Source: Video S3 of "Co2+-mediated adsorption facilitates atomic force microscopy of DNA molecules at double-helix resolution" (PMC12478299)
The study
The authors attach 496 base pair linear DNA, amplified by PCR from lambda DNA, to freshly cleaved mica using divalent metal ions, and image it in liquid by AFM. They compare ion species and concentrations.

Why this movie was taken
It is part of a high-speed AFM series at different ion concentrations. Here the buffer should contain 0.25 mM Co2+ (with 12.5 mM NaCl and 12.5 mM HEPES, pH 7.4), at room temperature. There is no fluorescent marker: colour shows height, from dark (low) to white (high), on a bar from -0.5 to 1.5 (unit not printed, presumably nm). One panel; scale bar 60 nm. The tip scans 300 lines per s with 512 lines per image, about 1.7 s per frame. A clock in seconds is printed; the file may join several recordings, so the clock may restart and the field change. Compact bright spots are not identified.

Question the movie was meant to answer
How do the shape and position of individual DNA molecules on the mica behave over time at this ion concentration?

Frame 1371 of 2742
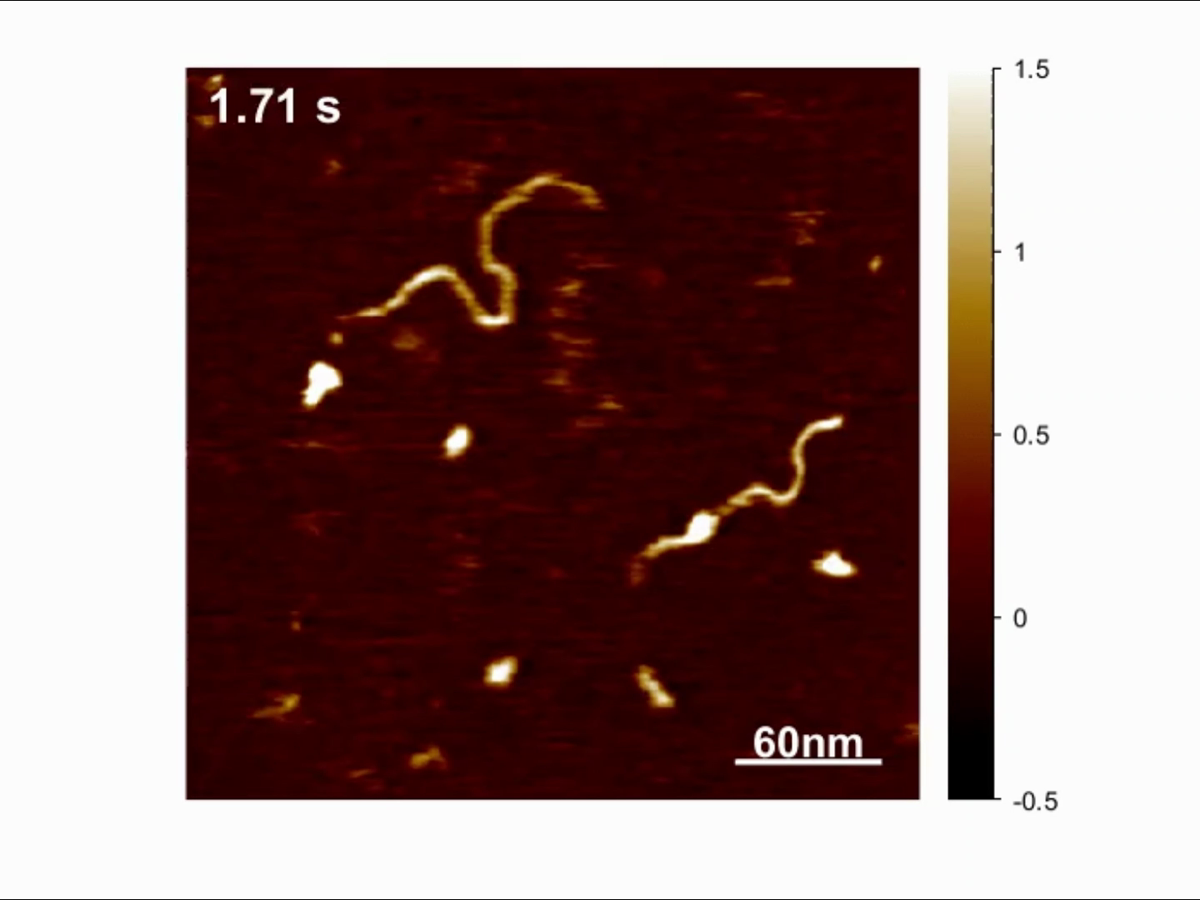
Double-stranded DNA and mica are both negatively charged, so divalent cations such as Co2+ must bridge phosphates to the surface, while Na+ competes for the same sites without bridging. At the inferred 0.25 mM Co2+, the question is whether these bridges pin the DNA or keep breaking and re-forming, letting segments slide, bend or lift off.

At 1.71 s on the clock, two DNA molecules are held well enough for the tip to trace most of their paths. The upper one follows roughly 170–180 nm, close to the 169 nm expected for 496 bp of B-form DNA, so it is probably one intact, uncondensed duplex. Its tight U-bend is sharper than thermal bending usually gives a duplex with a persistence length near 50 nm, perhaps because surface contacts hold it there.

The lower molecule shows only about 115–120 nm, with a tall spot along it and an end that fades out. The missing length may be compacted in that spot or poorly held and moving; it could also be a shorter fragment with a bound particle. Broken streaks between the two are probably weakly bound DNA shifting between scan lines. Attachment therefore looks uneven, but one frame cannot show whether the traced molecules move.

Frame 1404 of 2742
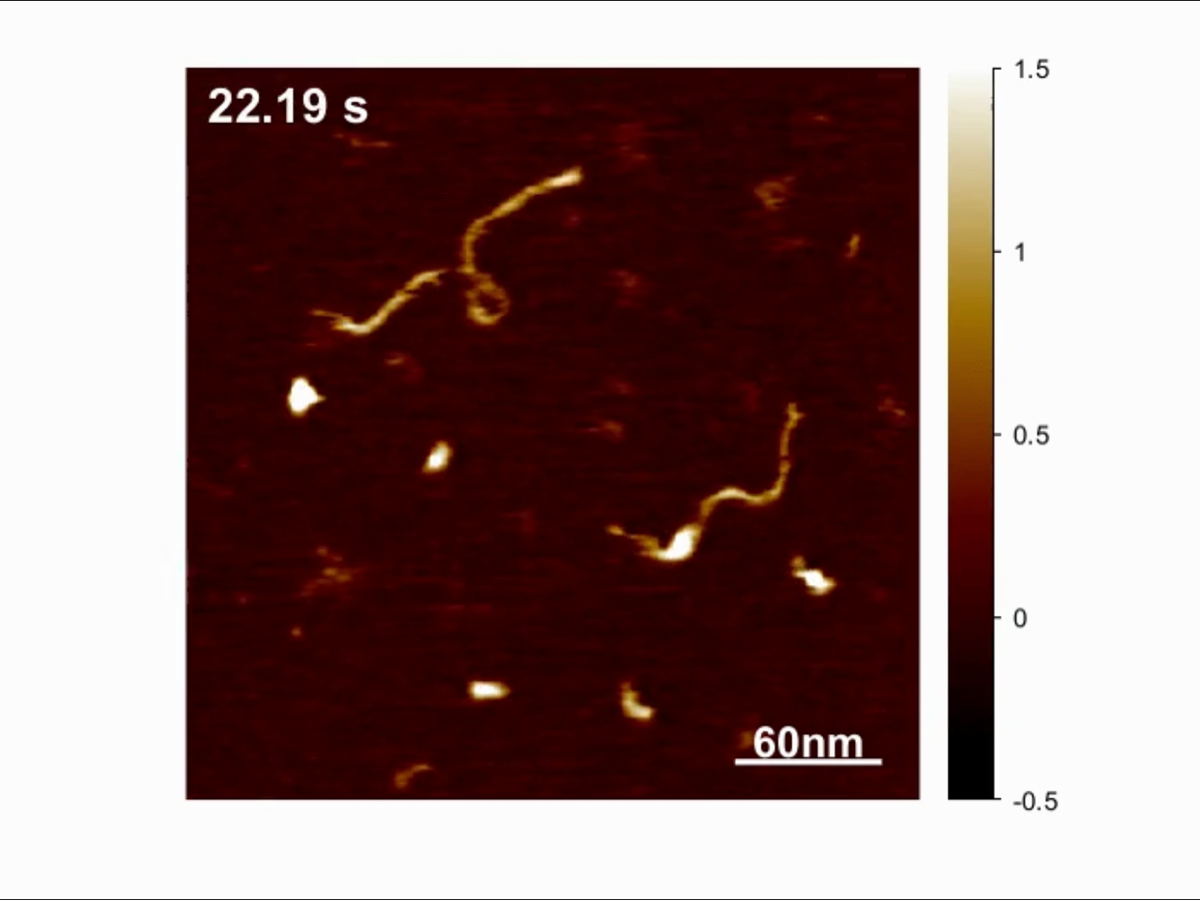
Both DNA molecules stay on the mica while changing shape, so Co2+ bridges here probably hold a duplex at several points but break and re-form often enough for segments between them to move. In the upper molecule, the two arms of the U-bend converge between about 5 and 10 s and close into a small loop, which changes shape but is still there at 22 s. It takes up roughly 50–60 nm of duplex, a costly bend, so surface contacts or Co2+ at the close approach may stabilize it. The images don't settle whether the duplexes cross or lie side by side. The bend was therefore not simply pinned, as I suggested earlier.

The lower molecule's short arm swings about the tall spot between 5 and 8.5 s, then keeps shifting, while its wavy middle largely keeps its shape. The spot stays with the DNA, but could still be a particle or compacted duplex. Free ends flicker most, probably through thermal motion, perhaps with tip pushing. The slight displacement shared with the compact spots is mostly stage drift.

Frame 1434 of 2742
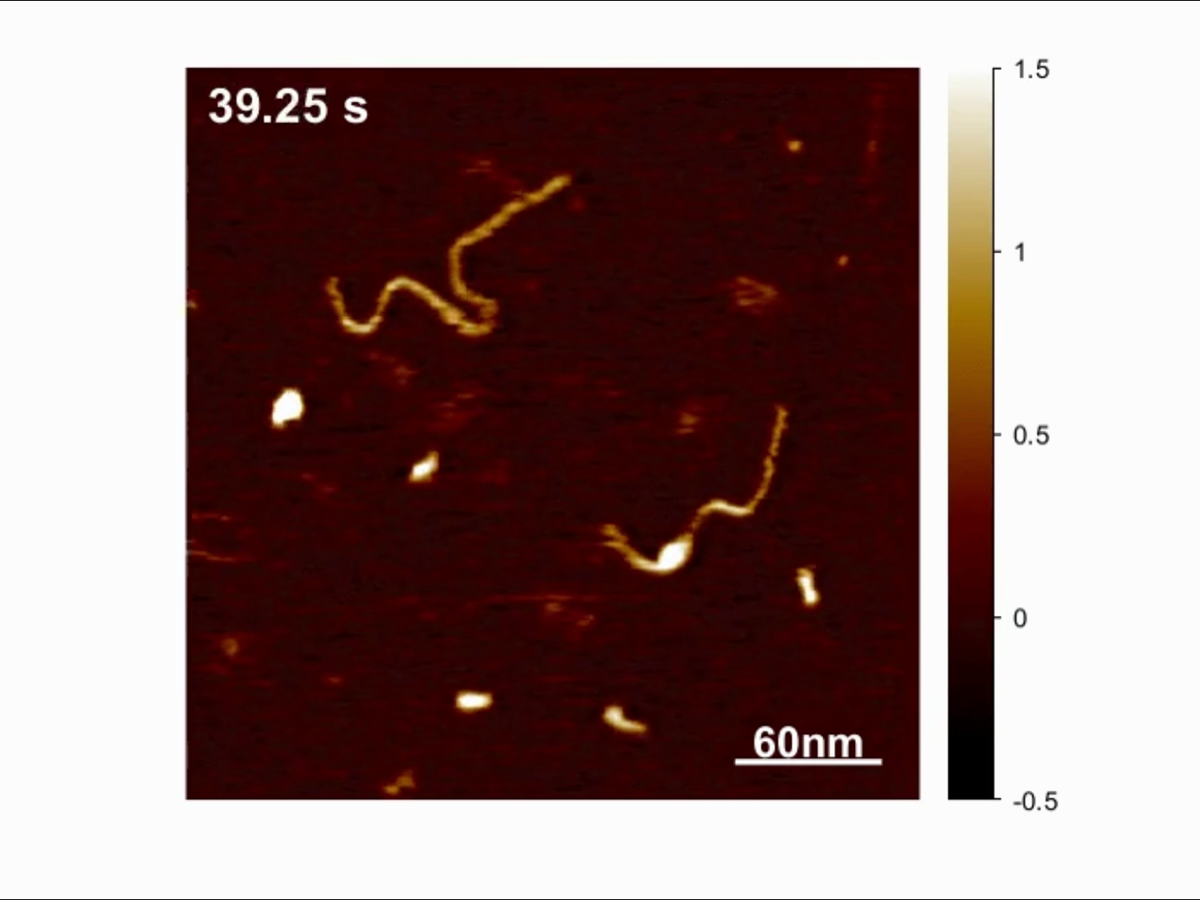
The upper DNA gives up its loop but stays on the mica, so the contact closing the loop was temporary while other Co2+ bridges kept holding the duplex. The loop persists at 25.6 s, but by 27.3 s the stretch joining it to the left arm is faint and broken, probably because it was loosely held and moving between scan lines. By 30.7 s the duplex traces cleanly as an open hairpin-like bend, which lasts to 39 s. Relief of bending strain probably favoured the opening. Opening with no end threading back suggests the arms lay side by side, though a loosened strand could also have lifted over a crossing.

The left end turns upward by 25.6 s and settles into a second bend, while the opposite arm mostly holds its course: attachment is rearranging piecemeal. Traced length remains about 175 nm, consistent with uncondensed DNA.

In the lower molecule, the short arm swings up by 30.7 s and back by 35.8 s, pivoting at the tall spot, so this end remains weakly held.

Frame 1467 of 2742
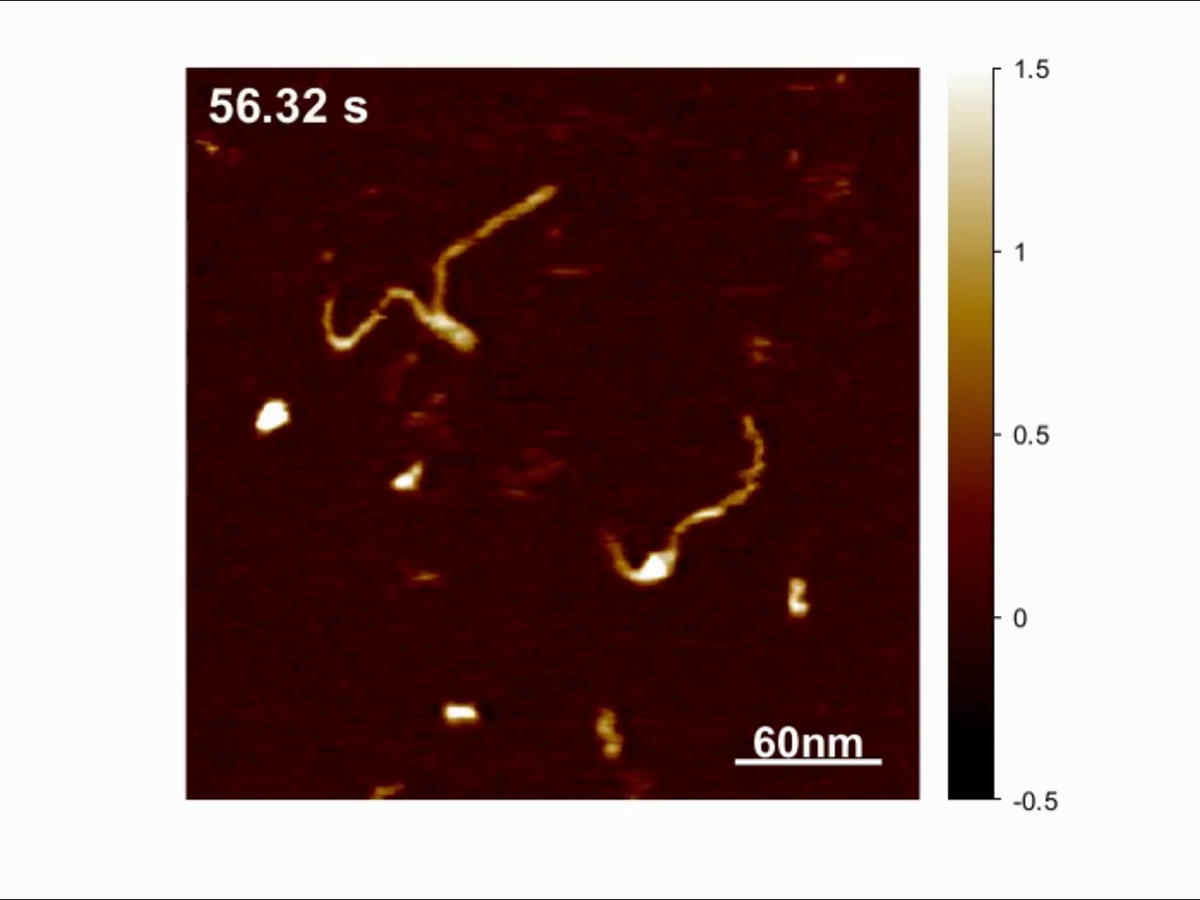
The upper DNA brings the arms of its hairpin bend back together while staying bound to the mica. The open bend at 39.3 s has closed by 42.7 s into a thick, taller stub about 20 nm long, which lasts to 56.3 s. Either two duplex segments lie side by side too closely for the tip to separate, or they partly overlap. Co2+ could bridge their phosphates or screen their repulsion, but surface contacts could also hold the bend. Closing a second time at this bend suggests a preferred site, perhaps a kink, though residual contacts could explain it. Counting the stub twice gives about 185 nm, so doubling back fits without condensation.

The left end tightens into a V, then rounds into a U, while the opposite arm barely changes.

In the lower DNA, the previously stable middle now rearranges: the long arm looks broken at 47.8 s, then traces as a new bow by 51.2 s. Its bridges probably released and re-formed within seconds, without the molecule leaving.

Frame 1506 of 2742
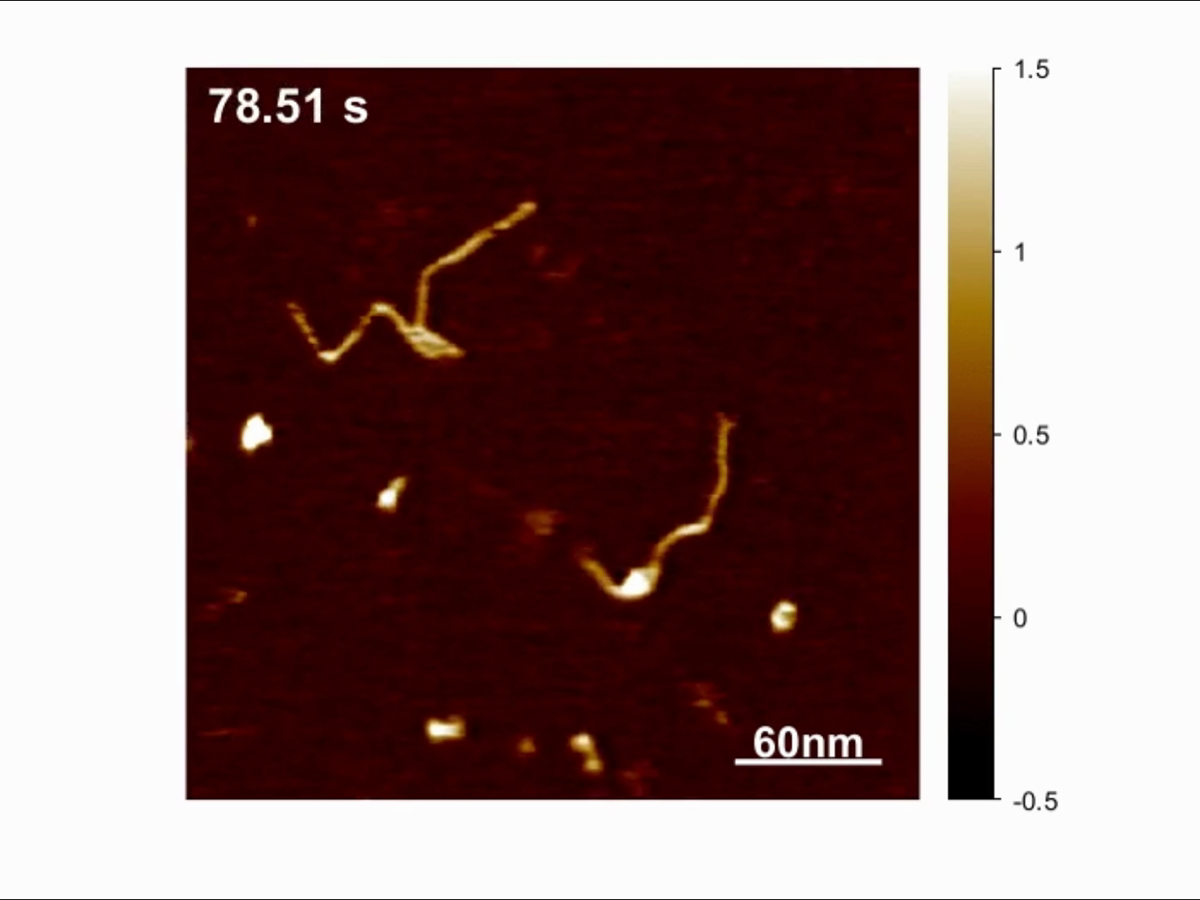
The upper DNA keeps its arms together from 56 to 78.5 s, making the contact about 36 s old. By 76.8 s a small gap shows inside the stub, and at 78.5 s two strands can be separated over part of its length. This favours a duplex folded back beside itself, as a very tight hairpin, over a fully collapsed clump. Whether Co2+ links the arms or the mica holds each in place remains open.

The left end stays curled until 70 s, then swings outward by 76.8 s and lies straight at 78.5 s. Relative to the compact spots, the corner it turns about has hardly moved. Probably Co2+ bridges hold that corner while those beyond it released, letting the stiff duplex uncurl, with or without a push from the tip.

The lower DNA's outer arm breaks up at 64.9 s, then retraces as straight, wavy, bowed and straighter shapes, while the short arm swings at the tall spot. Holding is therefore local: anchors last tens of seconds while neighbouring segments rearrange within seconds, and neither molecule leaves.

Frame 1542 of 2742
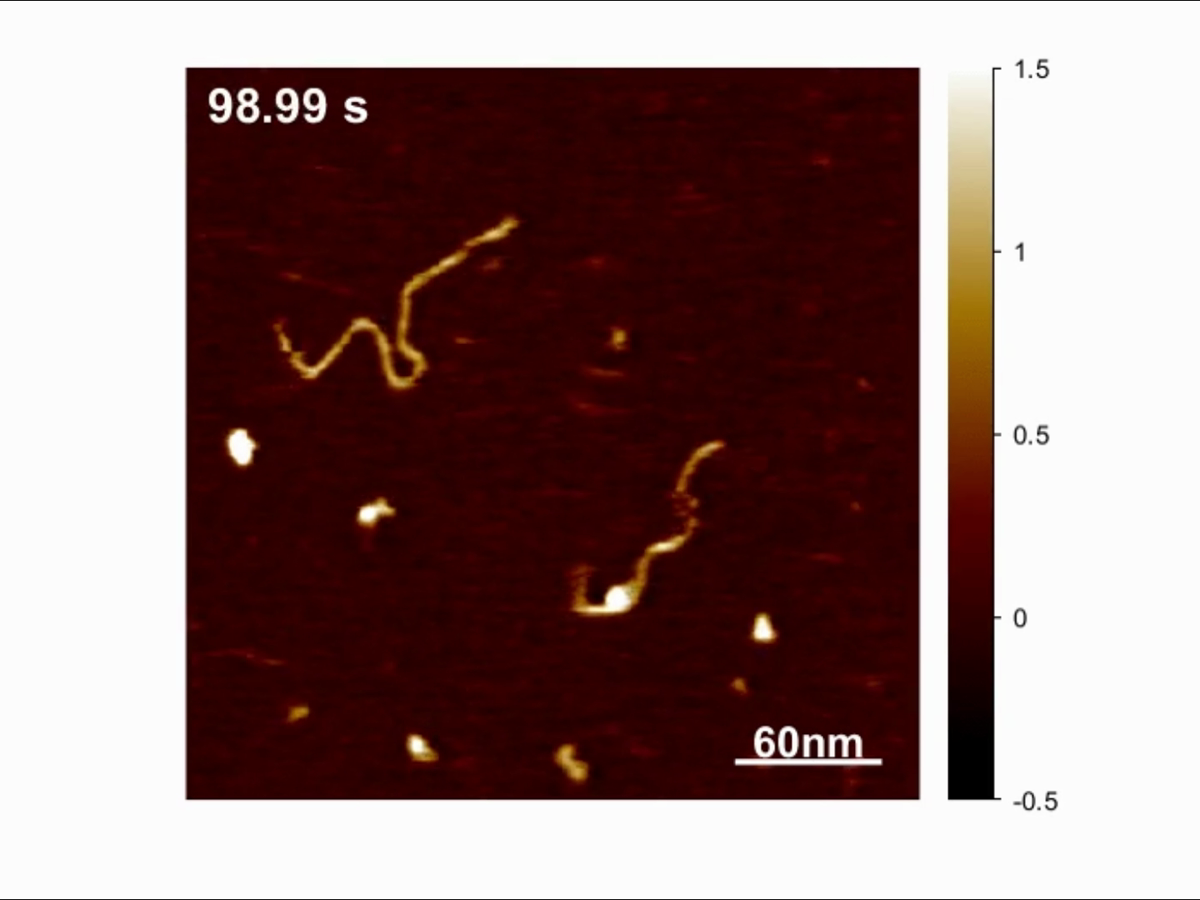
The upper DNA loosens its folded stub without leaving the mica. By 81.9 s the merged strands have separated into one traceable duplex with a small rounded bend, now turned away from the stub's former direction, and this shape lasts to 99 s. The whole path is about 180 nm, confirming that the stub was doubled-back duplex, not condensed DNA. The arms stay very close at the bend's neck, so a kink, surface bridges or Co2+ there probably still offsets the bending cost. The two outer arms largely keep their course, apart from a flickering left tip, so the release was local.

The lower DNA's short arm straightens at 85.3 s, then bends upward into an L by 93.9 s. Its outer arm looks broken at 93.9 s, retraces, then blurs midway at 99 s while the tip beyond is clear, probably because a bridge holds the tip while the stretch behind it moves.

At 90.5 s a faint, broken strand roughly 45 nm long appears between the compact spots, then fragments and is gone by 99 s. It may be a third, barely held DNA.

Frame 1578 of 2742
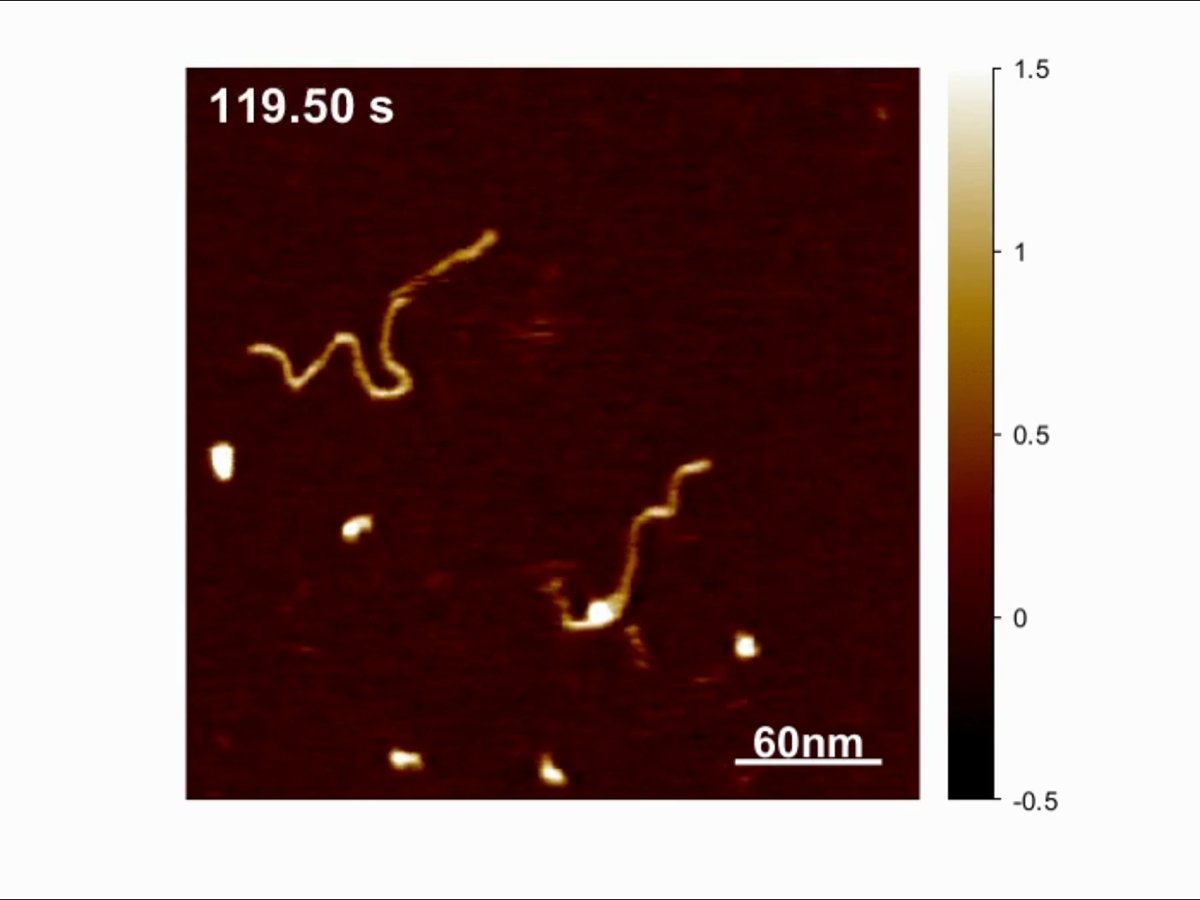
The upper DNA relaxes its tight bend while its corners stay anchored. Between about 99 and 111 s the arms at the bend's neck spread from roughly 8 to 11 nm, and the teardrop becomes an open U that remains at 119.5 s. This weakens the case for a lasting Co2+ link between the arms; separate surface bridges are probably enough to hold the curve. Allowing for stage drift, the left corner has barely moved, yet the end beyond it swings outward by 107.5 s, flickers, and lies flat at 119.5 s.

The lower DNA's outer arm breaks up midway at 112.6 s, then retraces as a stepped path with its tip still in place. Its short arm extends, appears forked at 110.9 s, and bends upward again. The fork probably records one arm caught in two positions within a single scan, rather than branched DNA, though a second strand at the tall spot is possible. A faint fragment beside that spot at 119.5 s could be such a strand.

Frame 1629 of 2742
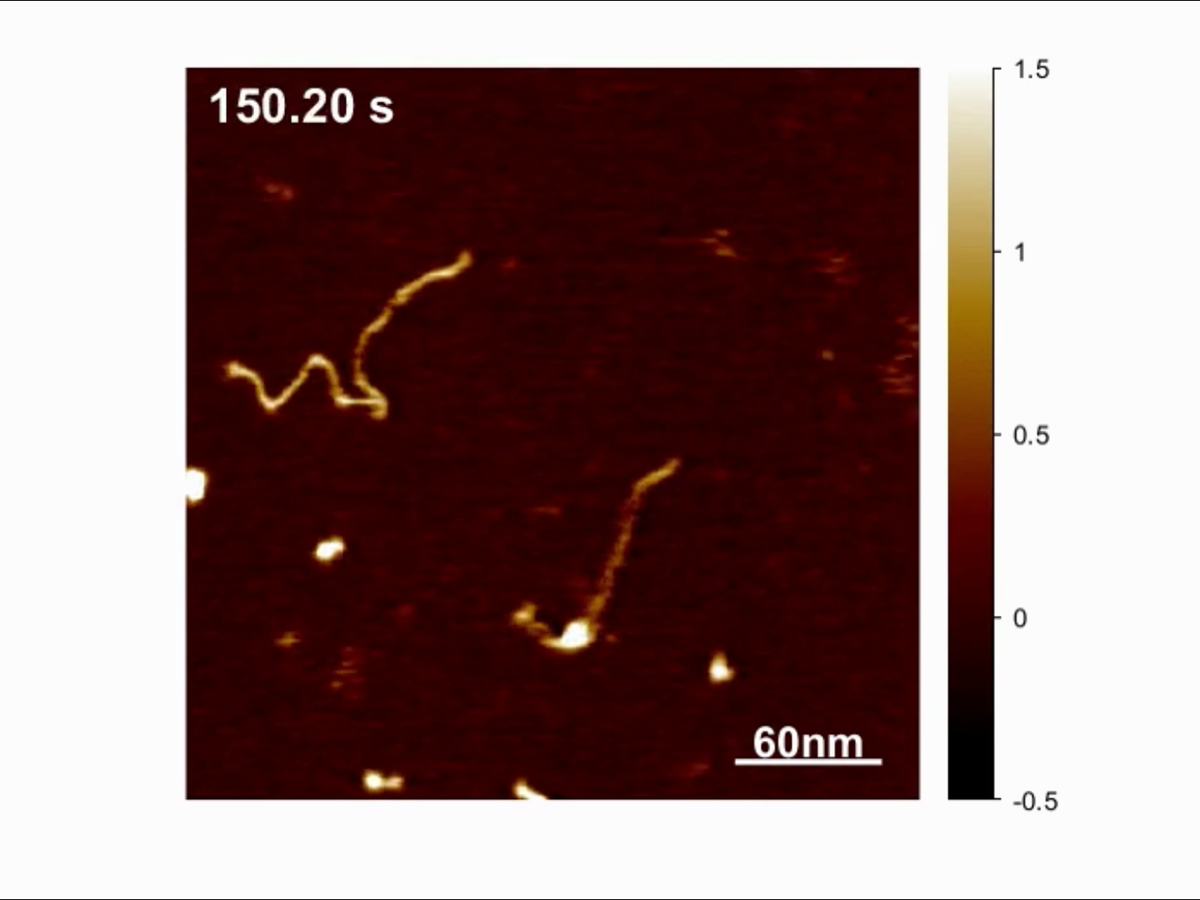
The upper DNA concentrates its bend into a sharp corner while the rest of the molecule stays anchored. The open U at 119.5 s is pointed by 124.6 s, with the two arms converging at its tip, and remains so to 150 s. A kink or very local bend, stabilized by surface bridges, is probably reforming where the duplex was folded before. Both ends and the left corner move only with the stage drift, and the previously flickering left end keeps nearly the same course, so its bridges seem to have settled.

The lower DNA's outer arm loses its steps through several broken, hooked shapes and is nearly straight by 145 s. Its length stays near 86 nm while its tip, corrected for drift, slides about 9 nm outward: intermediate bridges probably released, letting the stiff duplex straighten, and the tip contact was less fixed than I suggested. The short arm keeps swinging about the tall spot. Faint fragments recur beside that spot but also far away, weakening the case for a second strand there.

